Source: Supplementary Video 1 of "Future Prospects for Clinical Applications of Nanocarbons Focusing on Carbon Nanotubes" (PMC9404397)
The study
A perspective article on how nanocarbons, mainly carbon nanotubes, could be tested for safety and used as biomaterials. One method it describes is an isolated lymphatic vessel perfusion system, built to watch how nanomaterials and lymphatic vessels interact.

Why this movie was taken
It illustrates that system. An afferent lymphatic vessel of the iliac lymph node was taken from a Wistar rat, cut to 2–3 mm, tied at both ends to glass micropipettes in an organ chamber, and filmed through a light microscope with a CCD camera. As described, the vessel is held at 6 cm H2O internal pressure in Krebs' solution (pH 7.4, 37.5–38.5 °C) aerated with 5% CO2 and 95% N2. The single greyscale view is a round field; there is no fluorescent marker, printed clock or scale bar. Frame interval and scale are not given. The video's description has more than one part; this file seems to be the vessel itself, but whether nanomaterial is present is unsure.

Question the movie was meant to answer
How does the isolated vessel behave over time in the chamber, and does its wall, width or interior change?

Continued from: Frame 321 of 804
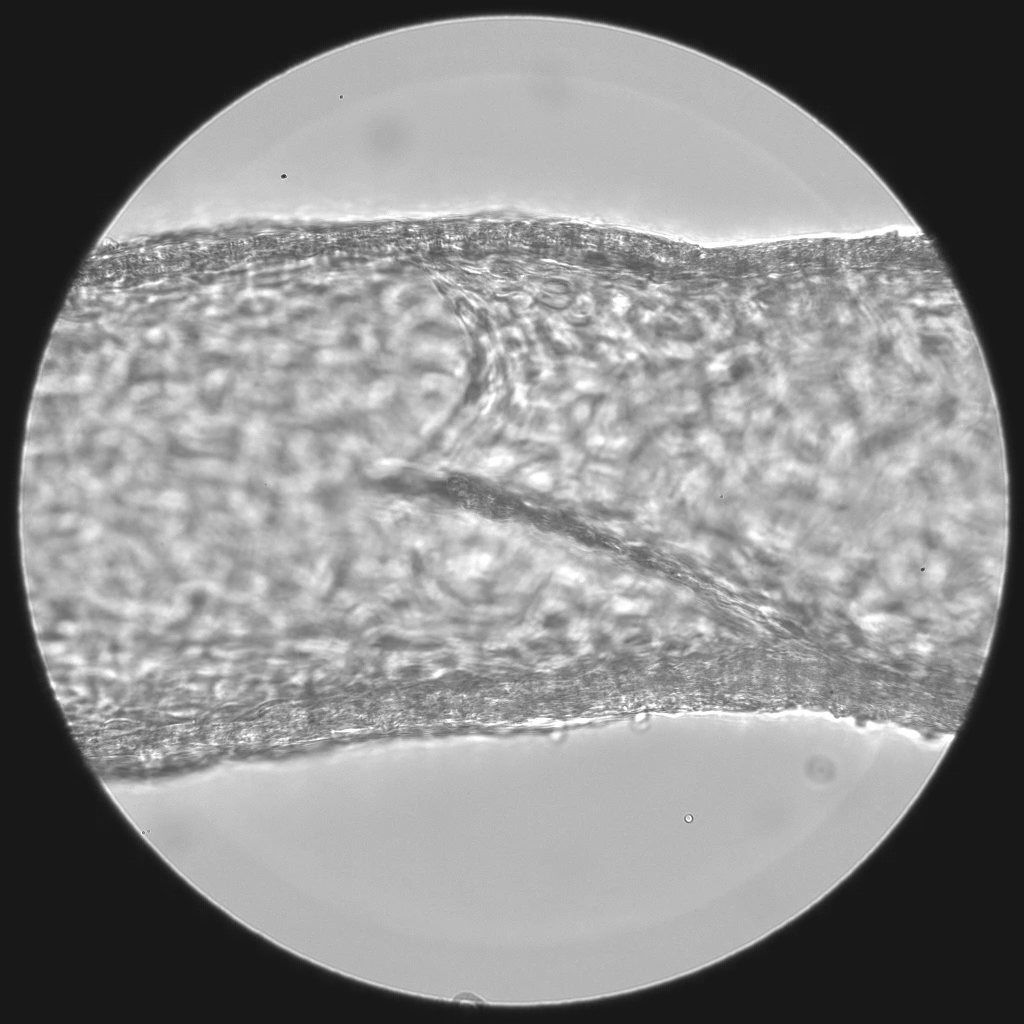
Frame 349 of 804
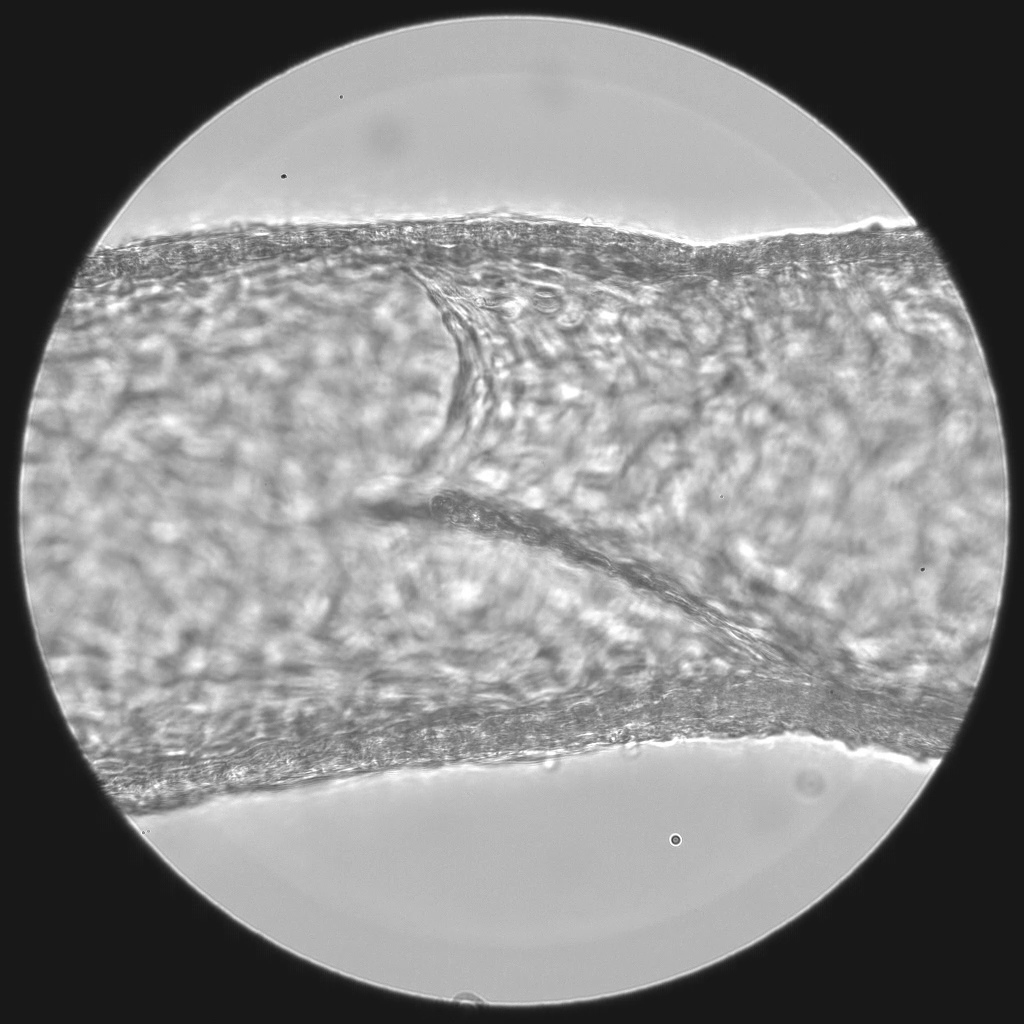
The lymphatic muscle is in late relaxation, and the vessel refills toward its diastolic width, gaining about 6–7% around the valve to end within roughly 3–4% of full distension. It widens more slowly per frame than over the previous interval but has not stopped. This fits a muscle that has lost most of its active force, leaving stretched collagen and elastin to balance the internal pressure. The segment beyond the leaflet's base widens about equally, so the two lymphangions now recover together.

Most of the displacement is again at the lower wall while the upper wall barely moves near the valve, repeating the asymmetry of the first refilling. The vessel is probably held unevenly and bows as it fills.

The lower leaflet's base follows the beads on the lower wall, but its round end sinks only about half as far, leaving the leaflet arched with a flatter tip. The round end also moves downstream about twice as far as these beads, so the leaflet is probably retensioning as well as being carried. Spreading attachments or a small pressure difference could do this. The upper leaflet's fold lengthens, and a narrow cleft of nearly unchanged size still lies between its end and the lower leaflet.

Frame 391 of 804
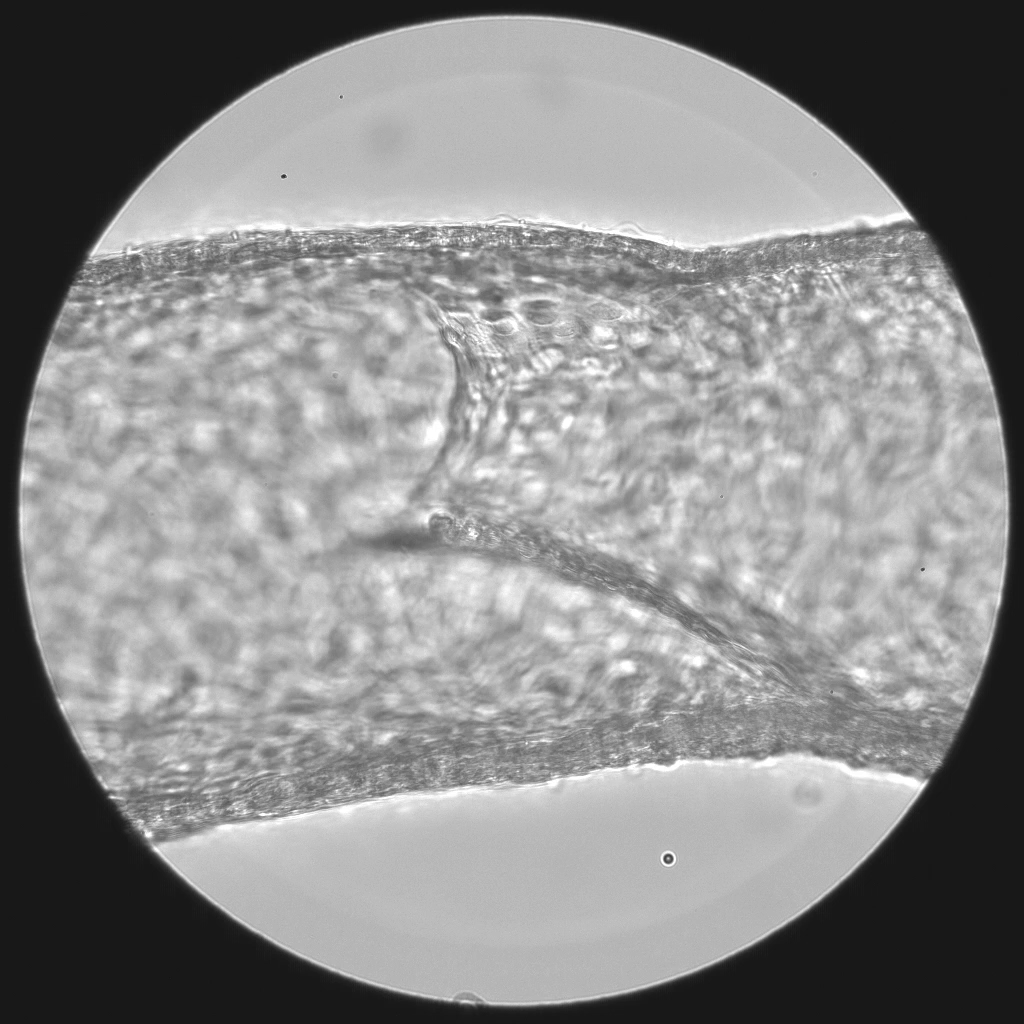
The lymphatic muscle completes its relaxation and the vessel settles back near full diastolic width, gaining roughly 3% around the valve. Widening slows through the interval and has nearly stopped by its end. The wall now probably balances internal pressure with stretched collagen and elastin plus any residual tone. Returning close to its pre-beat width favours a reversible phasic contraction over slow loss of tone or damage, although the pressure itself is not visible. The segment beyond the leaflet's base widens about as much, so both lymphangions now rest together.

The lower wall again does most of the moving, which continues the lopsided filling. The lower leaflet's base and round body follow it, but its middle lags and its blurred tip dips farther, arching the leaflet more strongly. Spreading attachments or weak flow could bend a flexible leaflet this way. The upper fold still ends near its partner, so valve opening remains unproven, and no new contraction has begun.

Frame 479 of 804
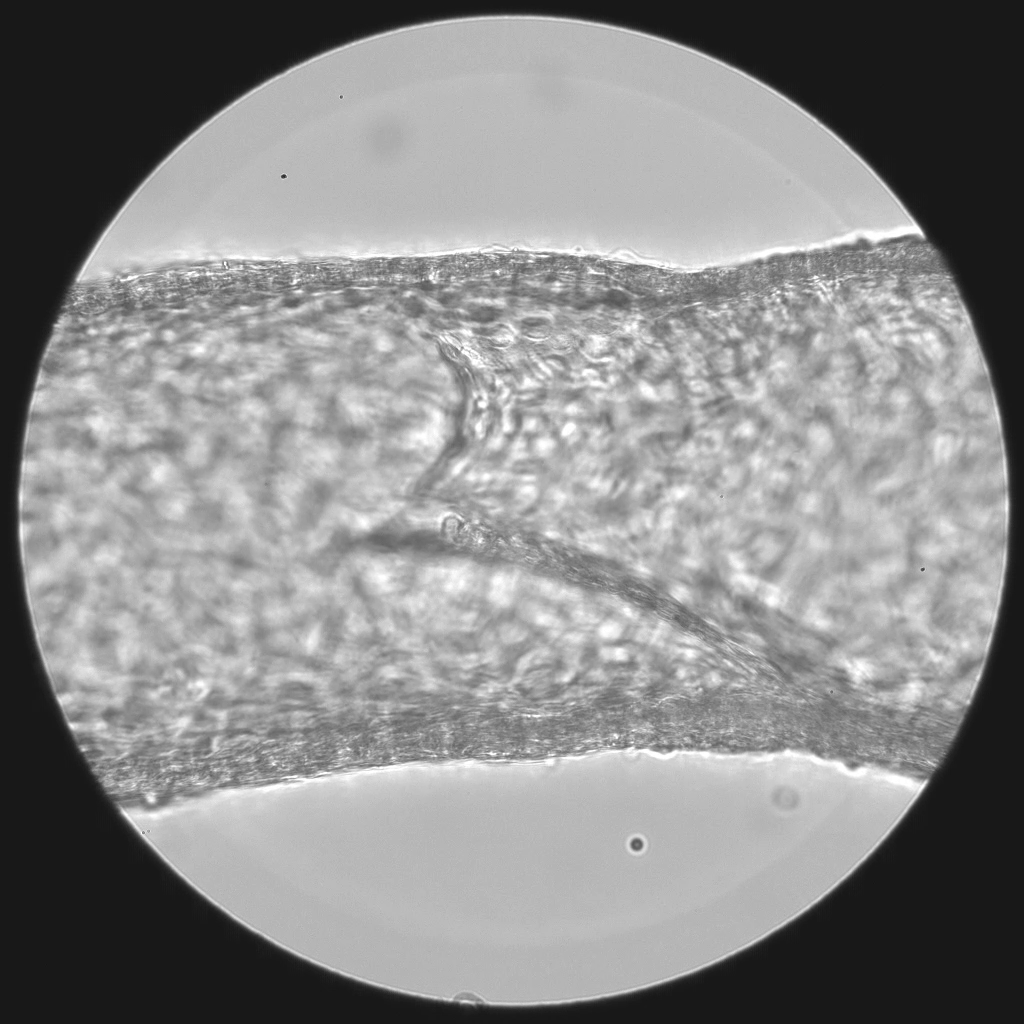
The lymphatic muscle pauses near full distension, then fires what looks like a second phasic contraction. The wall holds its width for more than half the interval, then both sides move inward at an accelerating pace, narrowing the vessel around the valve by about 10%. This comes roughly 340 frames after the same stage of the first beat, so spontaneous rhythmic pumping is now the best explanation. Stretch during the filled pause probably helps pacemaking cells reach threshold again.

The sinus side again leads, while the segment beyond the leaflet's base narrows by only about 3–4%. Repetition of this order suggests the sinus-side lymphangion is consistently excited first, or contracts faster.

The upper leaflet's curve shortens, and both it and the lower leaflet's round body shift slightly upstream while nearby wall landmarks stay put or move the other way. This differs from passive carriage by the wall and fits back-pressure on a closed valve, though slackening remains possible. The leaflets show no clear gap.

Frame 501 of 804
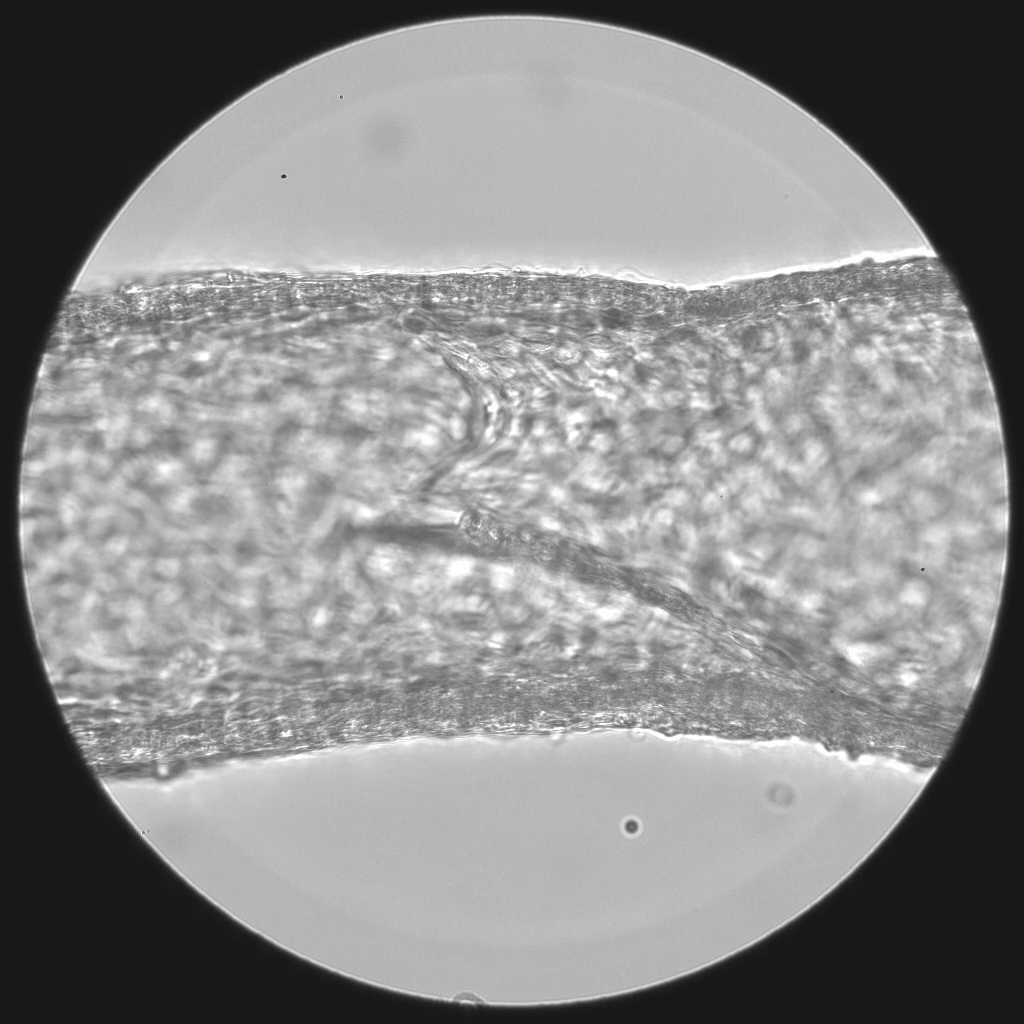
The lymphatic muscle deepens its second contraction, narrowing the vessel around the valve by roughly another 9%, to nearly a fifth below full distension. Both walls move inward fairly steadily with no plateau, so crossbridges are probably still cycling while calcium stays high. The first beat shortened by about the same amount at this stage, which suggests a similar excitation and load each time.

The segment beyond the leaflet's base is joining in but narrows by only about 5%. Its repeated lag strengthens the reading that the sinus-side lymphangion leads.

The upper leaflet bends more sharply upstream, and the round body on the lower leaflet shifts upstream farther than most nearby wall landmarks. Meanwhile the lower leaflet's drooping tip rises and straightens, undoing its diastolic arch. Back-pressure on a closed valve or attachments drawing together could do this. The leaflets still show no clear gap, so ejection here remains unproven.

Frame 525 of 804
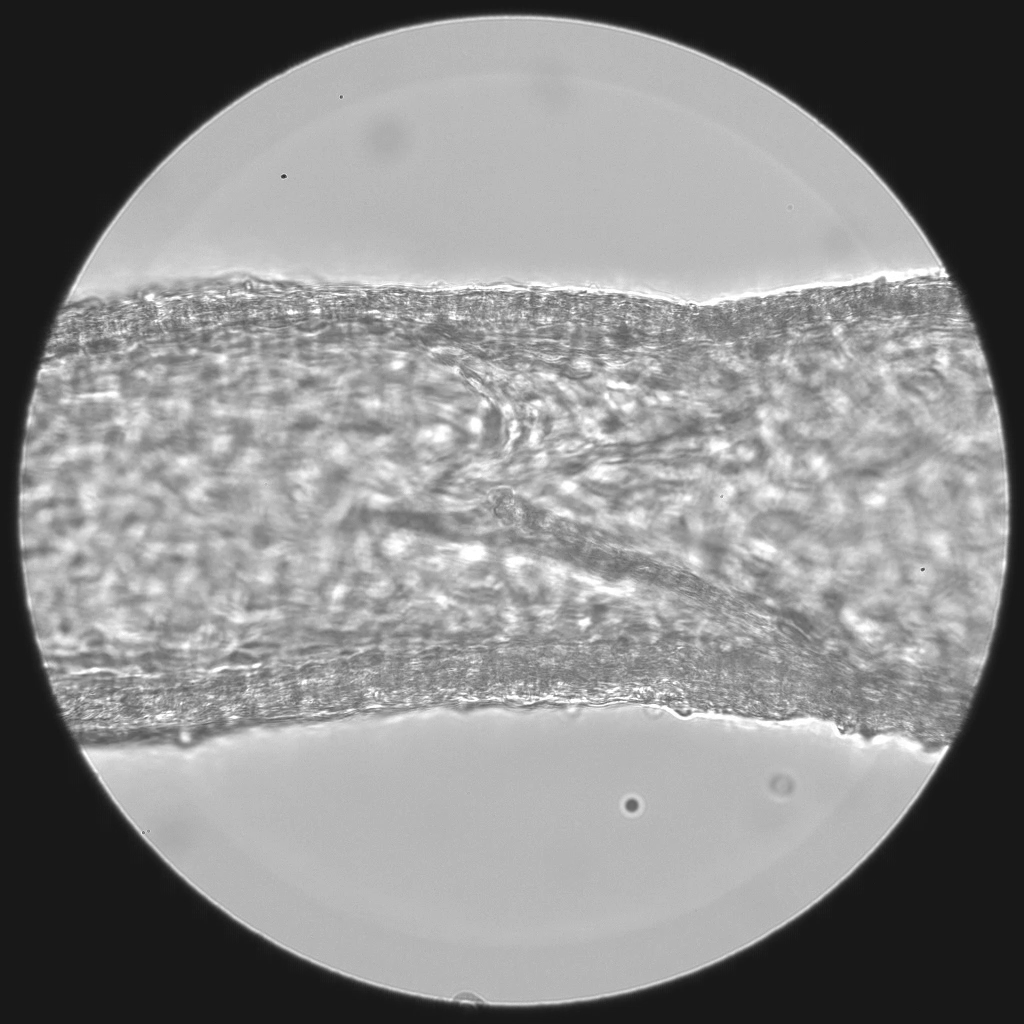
The lymphatic muscle keeps shortening in its second beat, narrowing the vessel around the valve by about another 9%, to roughly a quarter below full distension. The first beat was equally deep about 340 frames earlier, so size and timing both repeat, which fits a regular intrinsic rhythm. Both walls move inward without a plateau, so the peak is not reached. The wall thickens slightly, as a nearly incompressible tissue must when its circumference shrinks.

The segment beyond the leaflet's base now narrows about as much as the valve region. It has caught up late again, consistent with delayed spread of excitation from the sinus side.

The lower leaflet's round body and the upper fold shift upstream about twice as far as adjacent wall landmarks, and straight folds reappear behind the upper leaflet. Carriage by the wall cannot explain all of this; back-pressure on a closed valve or slackening leaflets could. The lower leaflet's tip blurs, and no clear gap shows.

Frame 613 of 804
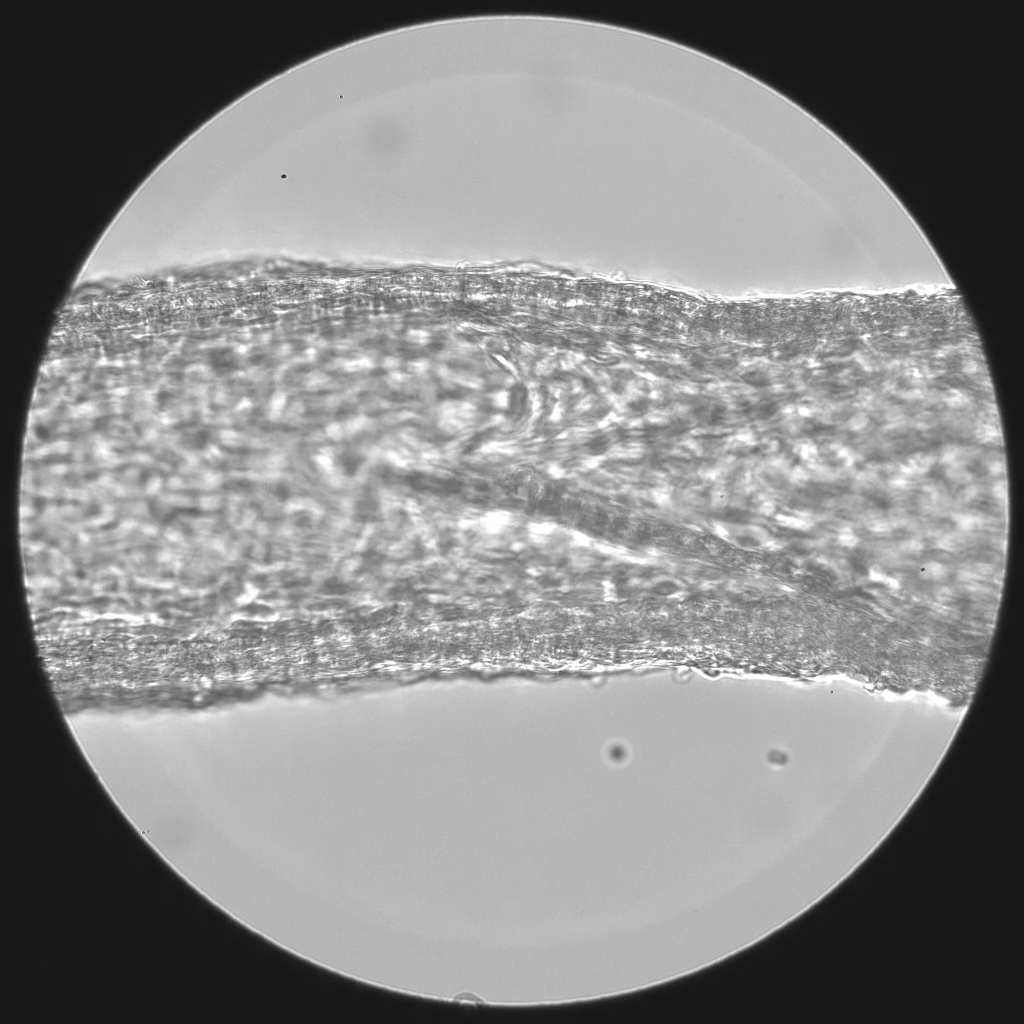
The lymphatic muscle completes its second contraction and starts to relax, about 340 frames after the same point in the first beat. Around the valve the vessel narrows by roughly another tenth, to about a third below full distension, then slows to a plateau. Crossbridge force and internal pressure are probably close to balance there. The wall then re-widens by roughly 8–10% late in the interval, presumably as calcium is cleared and myosin detaches. With similar depth, timing and reversal in both beats, intrinsic phasic pumping is strongly favoured.

The sinus side again eases first, while the segment beyond the leaflet's base stays near its narrowest, roughly 12% narrower than at the start of the interval. That lag repeats at onset and release, supporting a contraction wave that reaches the far segment later.

The lower leaflet again separates into two strands near peak narrowing. The strand with the round body rises until it touches or overlaps the upper fold, then leaves it as the wall eases, while the blurred strand stays behind. The repeat makes this a reversible movement of the valve tissue, either leaflets pressing together or overlap in projection. Over the whole interval the round body moves upstream about as far as the wall's beads; valve opening remains unproven.

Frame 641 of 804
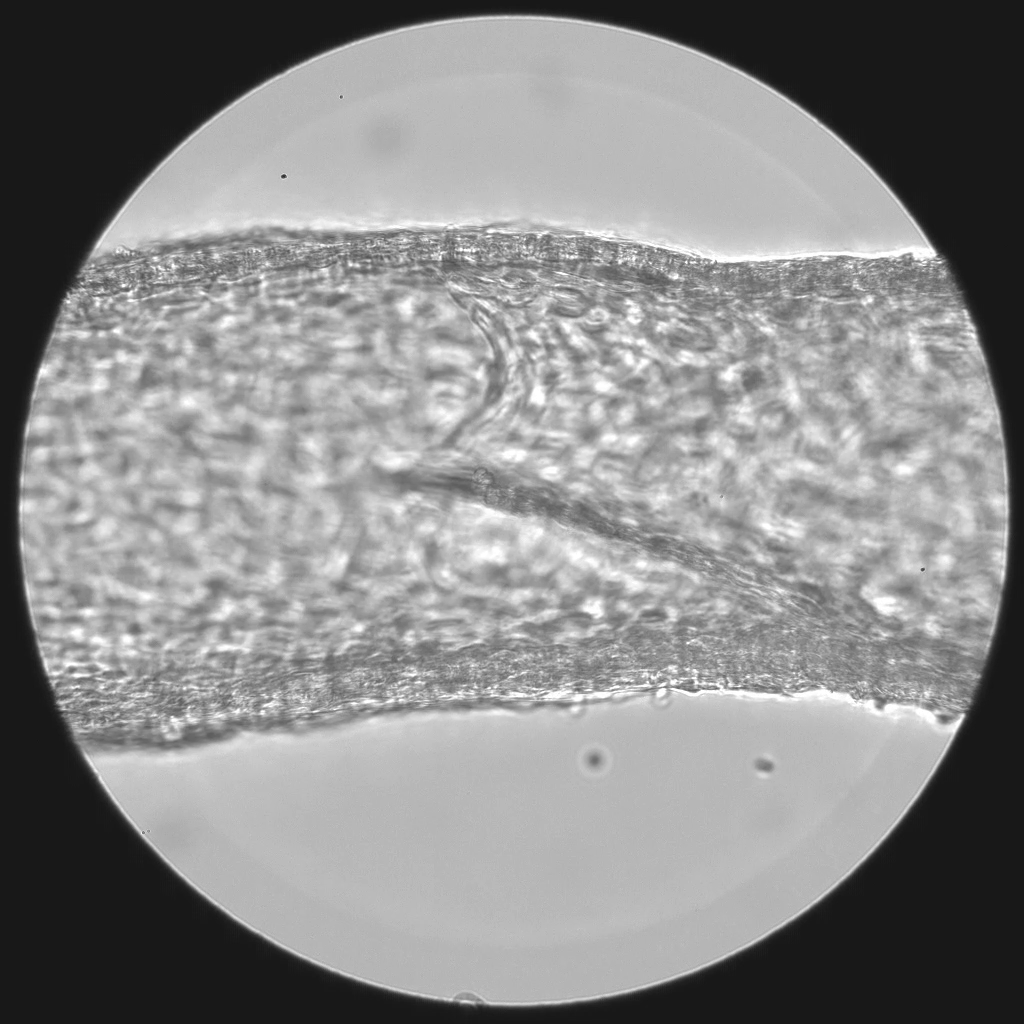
The lymphatic muscle relaxes along the whole visible vessel, repeating the refilling phase of the first beat about 340 frames earlier. Around the valve the vessel widens by roughly 17%, regaining about half of the diameter lost, and both walls move outward without a clear slowdown. Calcium is probably still falling, so pressure keeps stretching the wall as crossbridges detach. The wall thins as it spreads over a larger circumference. The segment beyond the leaflet's base now widens by about 13–14%, so its late release was again a delay and not sustained tone.

The upper leaflet's crowded folds resolve into one smooth curve, and the lower leaflet becomes a narrower, sharper band, consistent with slack being taken up as their attachments separate. The round body on the lower leaflet moves downstream about twice as far as beads on the adjacent wall. Wall carriage alone cannot explain that; retensioning or easing back-pressure could. The upper fold still bows upstream and ends a short distance from its partner, as it did at the same stage of the first beat, so refilling through this valve remains unproven.

